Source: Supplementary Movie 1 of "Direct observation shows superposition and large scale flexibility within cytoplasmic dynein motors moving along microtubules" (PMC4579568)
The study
The authors use cryo-electron microscopy and single-molecule fluorescence to study purified Dictyostelium discoideum cytoplasmic dynein motors, artificially dimerised by GST, on microtubules in the presence of ATP. No cells are filmed.

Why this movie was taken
It compares two dimeric constructs under the same conditions. Left panel: GST-380, with the Dictyostelium microtubule-binding tip (stalkhead). Right panel: GST-380H7, the same motor with its stalkhead replaced by that of human axonemal dynein 7 (DNAH7). Pink/magenta: dynein labelled with DY-647 through a SNAP-tag (about 0.5 dye per motor domain). Green: microtubules of porcine tubulin polymerised with GMPCPP, partly labelled with Oregon Green 488 and fixed to the glass by antibody. TIRF microscopy, 1 mM ATP, 0.5 nM dynein dimers. Recorded at 20 frames per second (50 ms per frame), shown 5 times faster than real speed; no clock printed. Each field is 71.68 µm wide and high; scale bars 10 µm.

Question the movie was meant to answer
How do the two constructs compare in their binding to, and movement along, microtubules in ATP?

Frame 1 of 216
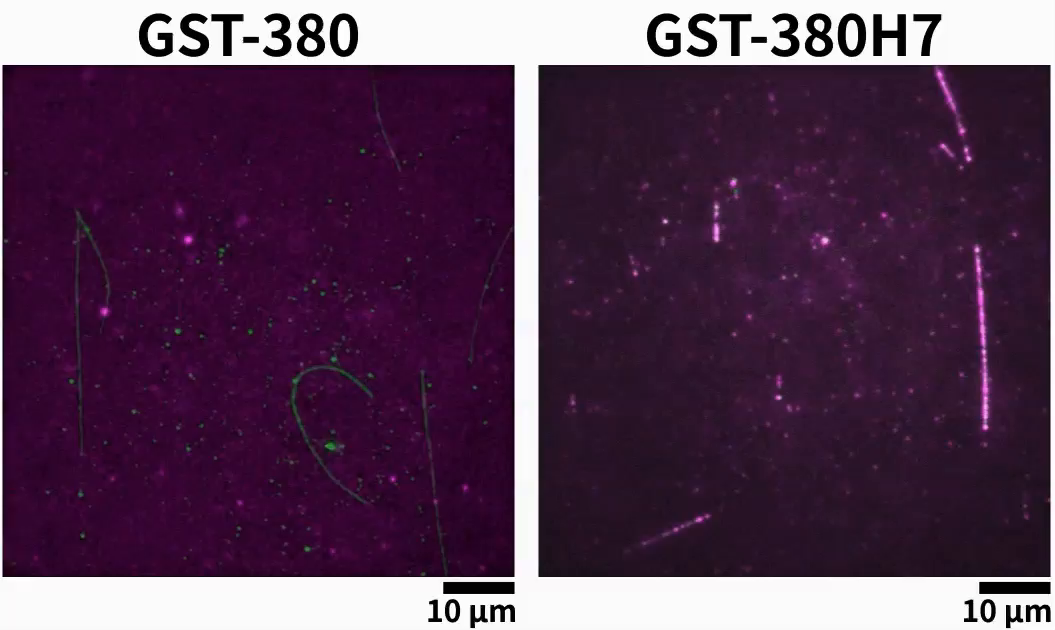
These are purified dynein dimers meeting surface-fixed microtubules in ATP. Each motor has an AAA+ ring that hydrolyses ATP, a linker that produces the power stroke, and a coiled-coil stalk ending in the small stalkhead that grips tubulin. From other work, ATP binding at the ring is signalled down the stalk and weakens the grip; hydrolysis and rebinding then restore it, and the linker stroke drives movement toward the microtubule minus end. GST pairs two motors, so one can hold while the other steps. Swapping only the stalkhead for that of DNAH7 asks how far this tip sets attachment and travel.

Already the two constructs differ sharply. GST-380 leaves its microtubules almost bare: tubulin label runs uninterrupted along them, with only an occasional dynein spot, such as one at the end of a curved filament. GST-380H7 coats several microtubules almost end to end, with beaded stretches where fewer motors sit, and its dynein signal hides the tubulin. At equal 0.5 nM dimer, this points to a higher attachment rate, longer dwell, or both, although display contrast seems to differ between panels. About half the motor domains carry no dye, so some dimers are invisible. One frame cannot show whether the bound motors are walking, diffusing or stuck.

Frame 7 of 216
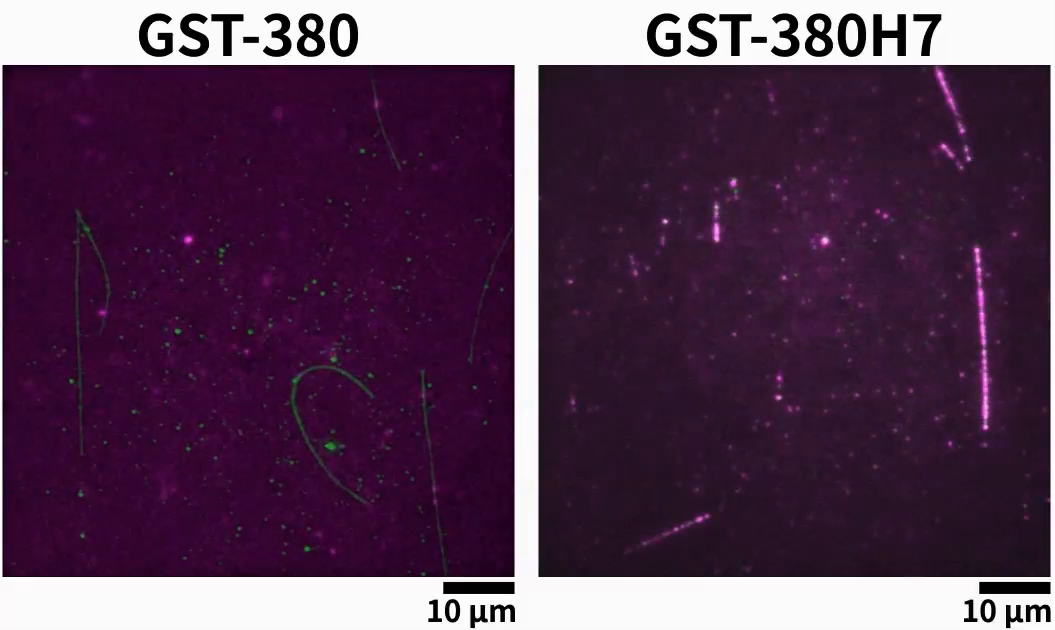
GST-380 dimers are landing on microtubules and mostly letting go again almost at once. On the strongly curved microtubule, one dynein spot brightens on the arch and fades, a second appears further round, and both are gone by now. Another comes and goes near the end of the straight neighbour, and a new one sits on the uppermost filament. None clearly travels before vanishing. Several sites repeating this fits short attachments, probably because ATP keeps the heads in weak-binding states much of the time; bleaching or blinking could end individual signals. The longer-lasting spot on the curved filament at the left has also dimmed, while a bright spot away from any microtubule persists, probably dynein stuck to glass.

GST-380H7 keeps its coat, with much the same beaded pattern, and signal has strengthened on a short filament near the top. Dwell times therefore look longer with the DNAH7 stalkhead, supporting tighter binding. Slow walking, or exchange within the crowded coat, cannot yet be excluded.

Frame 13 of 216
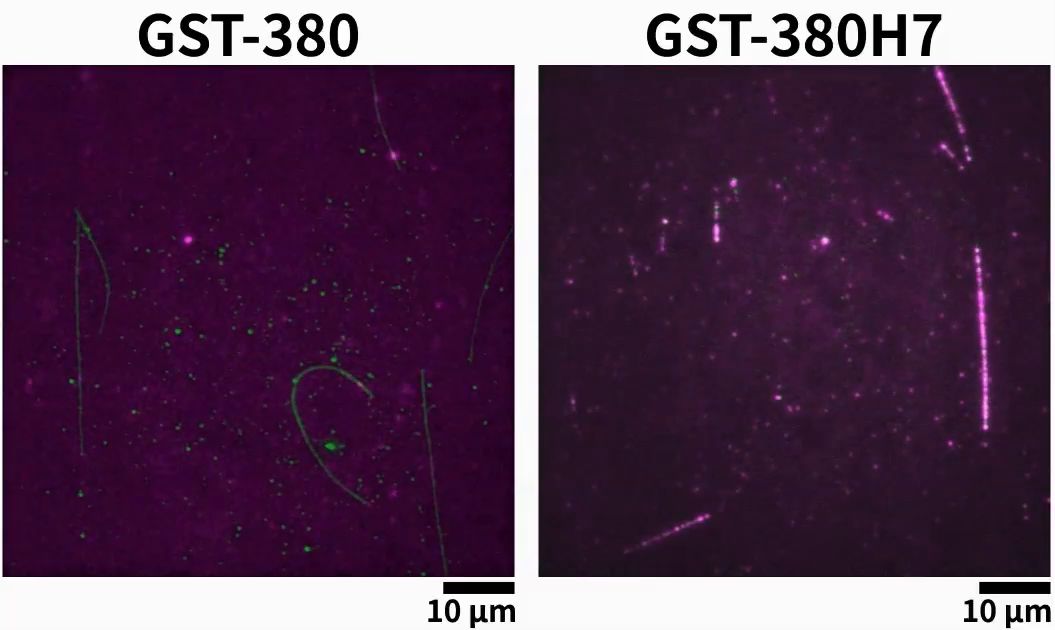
GST-380 dimers keep sampling the microtubules without staying. The spot high on the uppermost filament disappears, and a bright one later comes up near that filament's lower end. The filament between is bare in the meantime, so this is a fresh landing rather than a run of about 8 µm. The dimmed spot on the curved filament at the left is now gone, one flickers on its straight neighbour, and another has just reached the tip of the arched microtubule. Attachment sites therefore turn over quickly, consistent with weak grip in ATP. A spot near the arch brightens off any visible filament, probably dynein touching the glass.

GST-380H7 holds its dense coat, with no beads visibly shifting along it. The sparse sites do change: one of two spots on a short filament fades, while a nearby pair gains signal alongside. That suggests some binding and release, although bleaching could explain the loss. Directed stepping is still not evident in either construct.

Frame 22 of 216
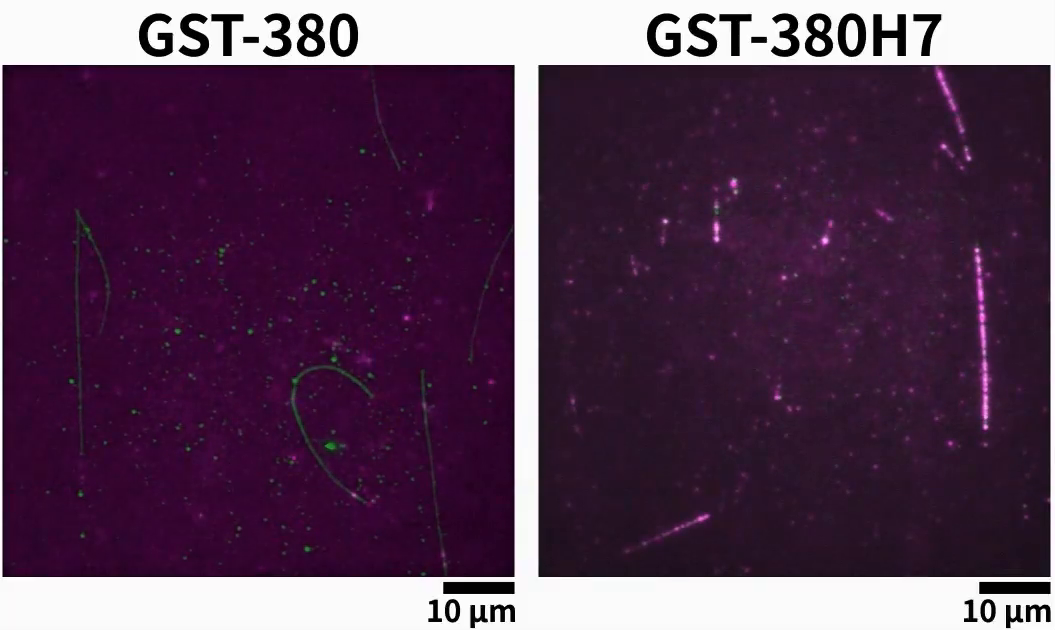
GST-380 dimers mostly land and let go, but one now takes a visible run. On the straight filament beside the arched microtubule, a motor lands about frame 17 and slides smoothly toward the filament's lower end, covering about 0.3 µm by this frame, while another, just beyond it, stays put. The steady advance along the lattice fits ATP-driven stepping rather than repeated landings. Elsewhere dimers hold one site for several frames: the motor at the lower end of the uppermost filament and one at the right edge vanish where they bound, a bright one on the arch's shoulder comes and goes, and another persists near the arch's opposite end. The long-lived glass-bound spot is also lost, a reminder that bleaching as well as release can end a signal.

GST-380H7 keeps its dense coat, but the coat is not frozen. A bead two-thirds of the way down the longest microtubule has moved about 0.3 µm toward the lower end, whereas tubulin-linked specks stay fixed. This is probably slow walking through the DNAH7 stalkhead; the sparse sites change by single spots.

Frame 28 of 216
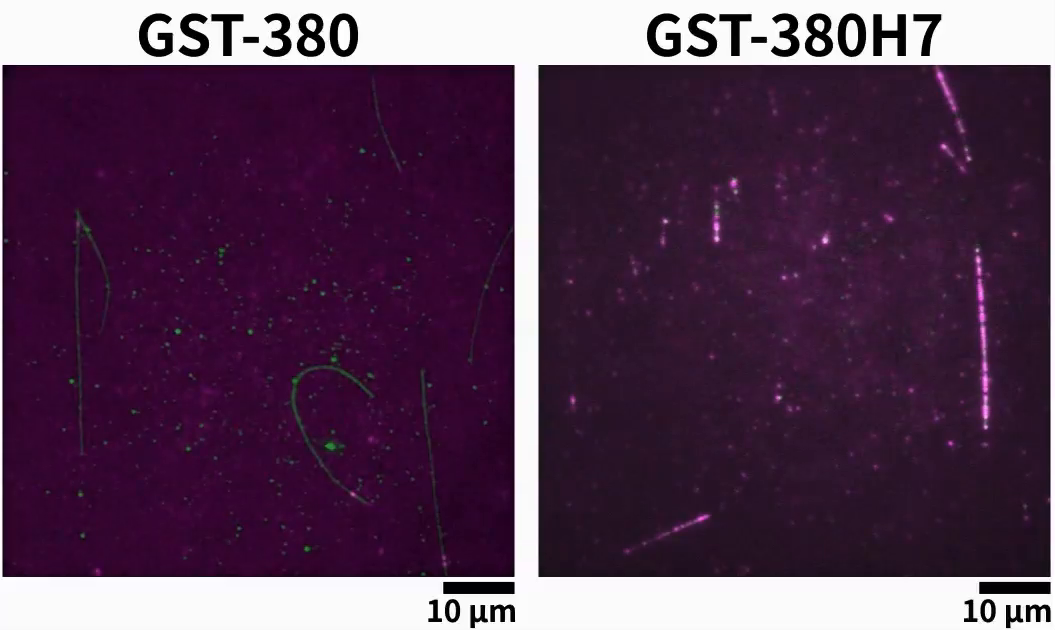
A GST-380 dimer keeps walking along the straight filament beside the arched microtubule, gaining about another 0.4 µm toward the lower end and closing on a second motor that holds its site there. Continuous movement in one direction, frame after frame, is what processive stepping should look like, with one head of the GST dimer holding while the other moves. The motor near the arch's open lower end creeps inward by only a fraction of its own width, so it may be stepping slowly or just wavering. A signal higher on the straight neighbour is lost, and a faint new spot marks the top of the straight filament at the left. Dimers therefore differ: some walk, some hold, most leave.

GST-380H7 keeps its coat while parts of it shift. A faint bead in the lower half of the uppermost microtubule advances about 0.3 µm toward that filament's lower end, probably by walking. At a sparse site, a short dynein stretch abruptly shrinks to one spot, more like loss of motors or dye bleaching than a walk. The short filament near the top regains signal toward its lower end, so binding continues.

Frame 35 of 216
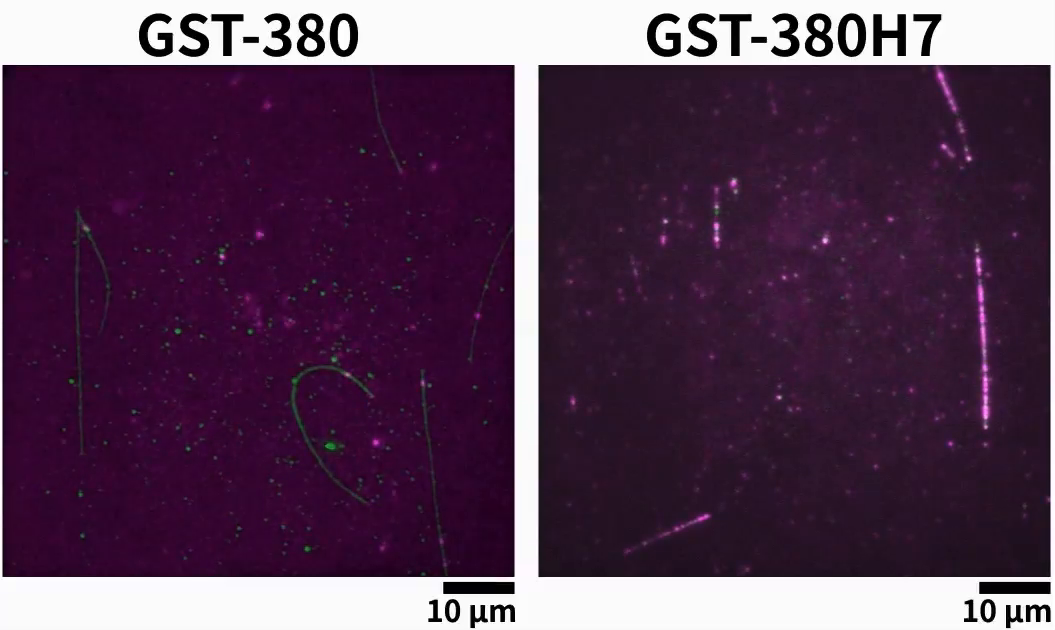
GST-380 dimers are now seen both finishing and starting runs on the same track. On the straight filament beside the arched microtubule, the walker comes up to the motor near the lower end, about 1 µm from where it landed, and its signal ends there at about frame 32. A second dimer then lands higher up and at once moves the same way. Two successive runs in one direction fit directed stepping on a polar microtubule, presumably toward its minus end. Elsewhere attachments stay short: the motor near the arch's lower end is lost, one flashes at its other tip, and another appears on the crown side about 4 µm away with no signal crossing between. Others settle briefly near the top of the straight neighbour and on the right-edge filament, and several spots stick to bare glass.

GST-380H7 motors advance within their coats. The bead followed on the longest microtubule has moved about 0.6 µm since frame 13, and the faint one on the uppermost microtubule about as far since frame 22, each toward its filament's lower end. One short filament gains signal at its lower end as others thin, so motors also bind and leave.

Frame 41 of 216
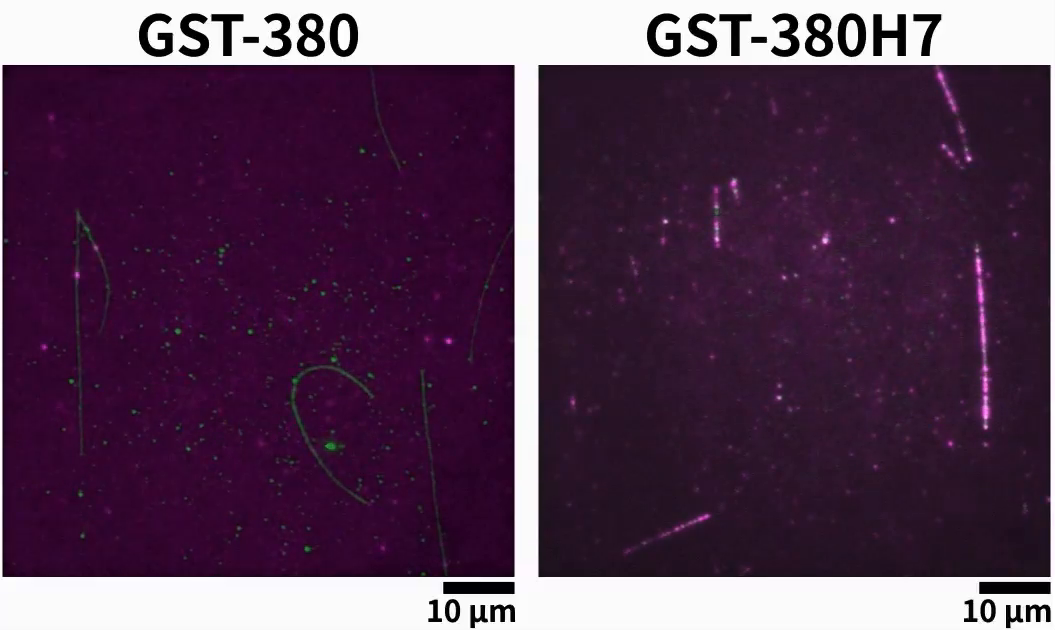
The second GST-380 walker on the arch's straight neighbour carries on toward the lower end, reaching roughly 0.5–0.6 µm from its landing site before it is lost at about frame 40. Its pace is much the same as the first run there, so when this motor does step it travels briskly but lets go soon. The other attachments, on the arch, the right-edge filament and near the top of the straight neighbour, all end. Brief signals at the arch's crown and opposite shoulder, micrometres apart, look like separate landings. New dynein stands on the straight filament at the left and on its curved neighbour. Glass-bound spots vanish too, so bleaching may contribute.

GST-380H7 motors keep moving more slowly within a coat that hardly thins. The bead on the longest microtubule gains about another 0.2 µm, and the one on the uppermost microtubule about 0.5 µm, both still toward the lower end. Slow travel with long attachment fits a stalkhead that holds tubulin tightly. On one sparse filament at the left the lower spot dims, while the stretch beside the uppermost microtubule gains signal.

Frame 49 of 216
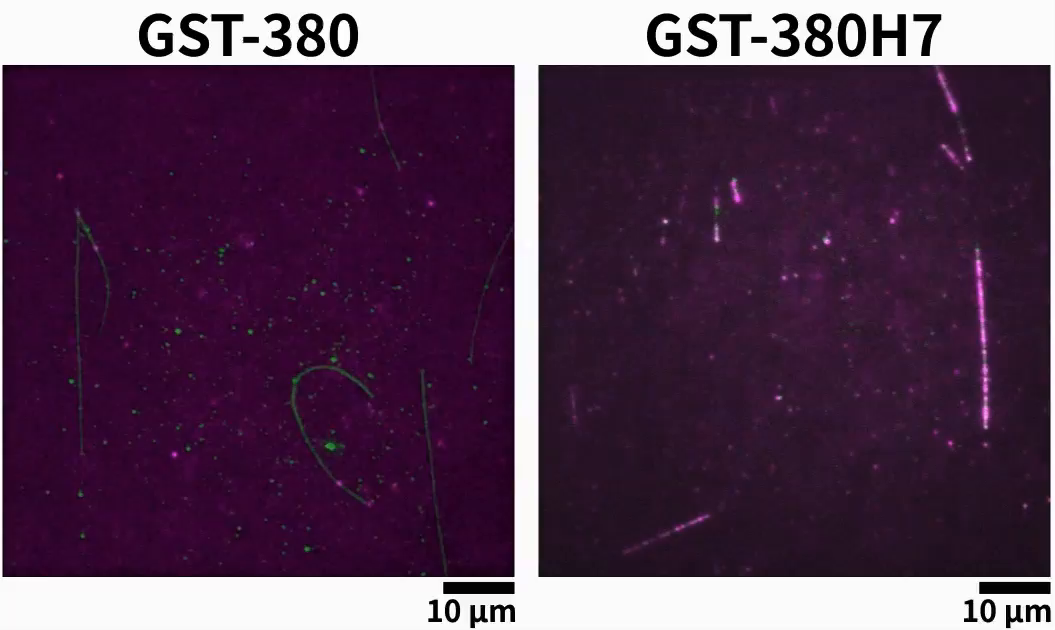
GST-380H7's coat is visibly rearranging, partly because its motors walk. The faint bead in the lower half of the uppermost microtubule travels on to about 1.5 µm from where it was near frame 22, then is lost, while the bead on the longest microtubule advances a further 0.1–0.2 µm. Both go toward the lower end. On the uppermost microtubule dynein thins over the lower half, exposing tubulin; this drop arrives in the last frame, where a compression refresh may bunch a gradual loss by release or bleaching. One of the paired short filaments loses dynein, while its neighbour gains a bright patch at its lower end, so motors have bound there. The longest coat persists, showing that walking motors can stay attached for long.

GST-380 dimers leave the middle of the straight filament at the left but stay on its curved neighbour, where one keeps its place throughout. New ones land near the lower end of the arched microtubule and on the uppermost filament. Neither moves before this frame, so these are attachments rather than runs.

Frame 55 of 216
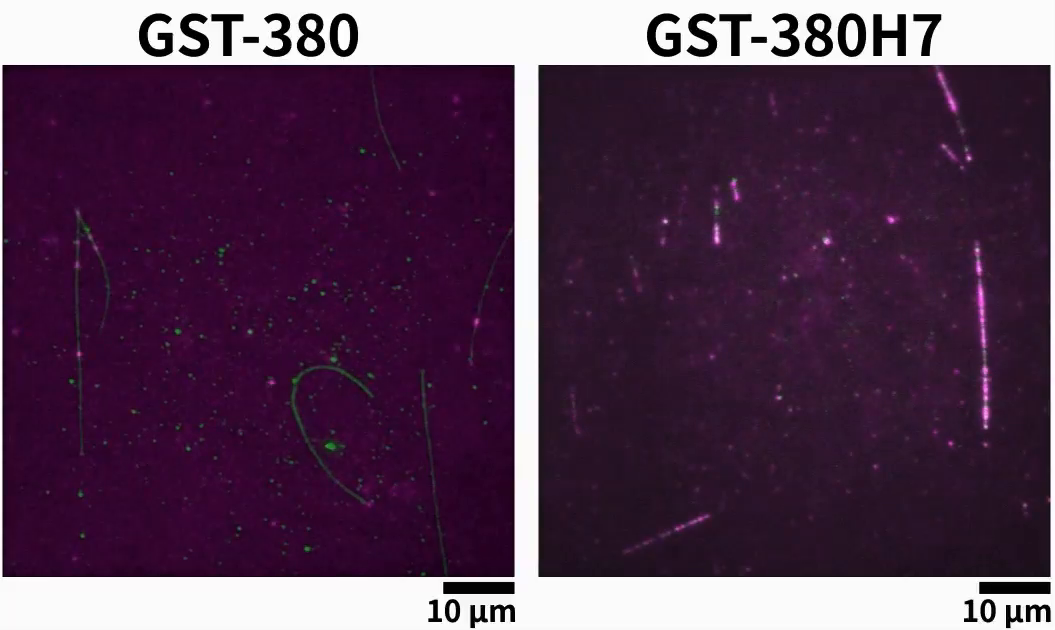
GST-380H7 motors change place along the lattice. On the right-hand one of the paired short filaments, the patch of dynein that gathered at the lower end has begun to move up it, by about 0.3 µm, while its partner stays gapped. A patch moving as a unit suggests several motors walking together, with this short microtubule pointing the opposite way to the longer ones. On the longest microtubule, a bead stands at the upper tip, then a gap, then the dense stretch; that gap is what motors walking away from the upper end would leave, although release or bleaching could also open it. The bead farther down barely moves in these few frames, so progress is uneven, perhaps because motors ahead block the track.

GST-380 dimers leave the arched and uppermost microtubules, while new ones land on the straight filament at the left and on the right-edge filament. The one on the curved left filament still holds. These scattered landings fit rapid turnover, with no run in this interval.

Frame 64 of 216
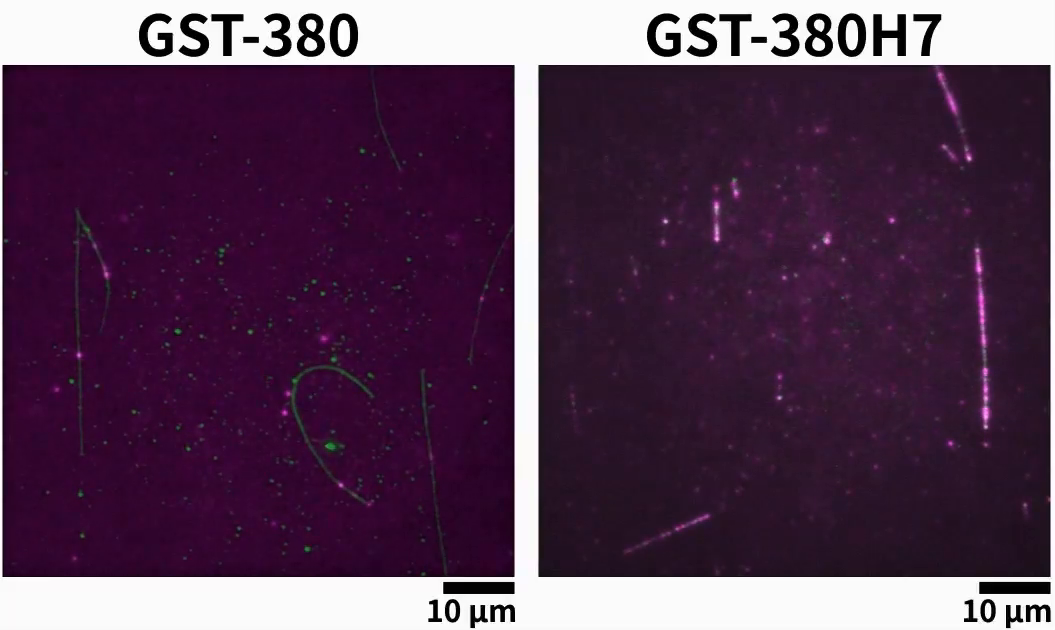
GST-380H7 motors walk along one short filament while refilling another. On the right-hand filament of the pair, the dynein patch moves about another 0.4 µm away from the lower end, leaving that end bare; the patchiness there is travel, not only loss. The longer filament of the pair refills: its exposed tubulin gap closes into an almost continuous dynein stretch. Bleaching cannot restore signal, so labelled motors must have bound there or moved in. The gap near the upper end of the longest microtubule also narrows, while most of the coat persists. Long attachment together with slow, directed movement therefore describes this construct better than a static coat.

GST-380 dimers remain sparse. On the straight filament at the left, a brief spot in its upper part is lost while the bright one lower down stays in place throughout. A motor on the lower arch also holds for several frames. On the curved neighbour, dynein appears further down while the earlier spot stays where it was, so this is a fresh landing; it then shifts about 1 µm within a few frames, either a short dash or a second landing.

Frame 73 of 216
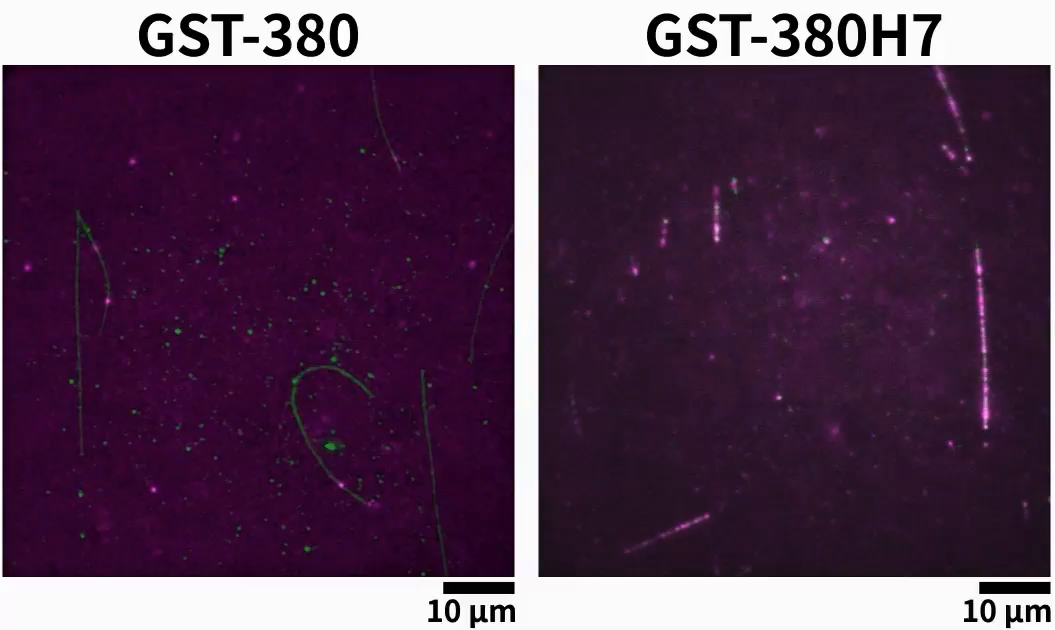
GST-380H7 motors are gained, lost and carried along. The patch on the right-hand short filament completes a move of more than 1 µm from the lower end, joining the dynein near the upper tip before it fades at the last frame. On the longest microtubule, the bead that had stood at the upper tip starts to leave it toward the lower end, the direction already seen in that coat. The sparse filament to the left of the pair turns from mainly one spot into a short row, and dynein strengthens just beyond it; bleaching cannot explain these gains. Tubulin reappears on the longer short filament and the uppermost microtubule, much of it in the last frame, where a compression refresh may bunch slower losses.

GST-380 dimers remain few. One holds its place on the lower arch throughout, and that on the straight left filament stays put and is then lost, while another lands between them in height and shifts down slightly before going. On the curved left filament one signal fades and another appears nearly 4 µm further along, with nothing between, so a fresh landing is likelier than a walk.

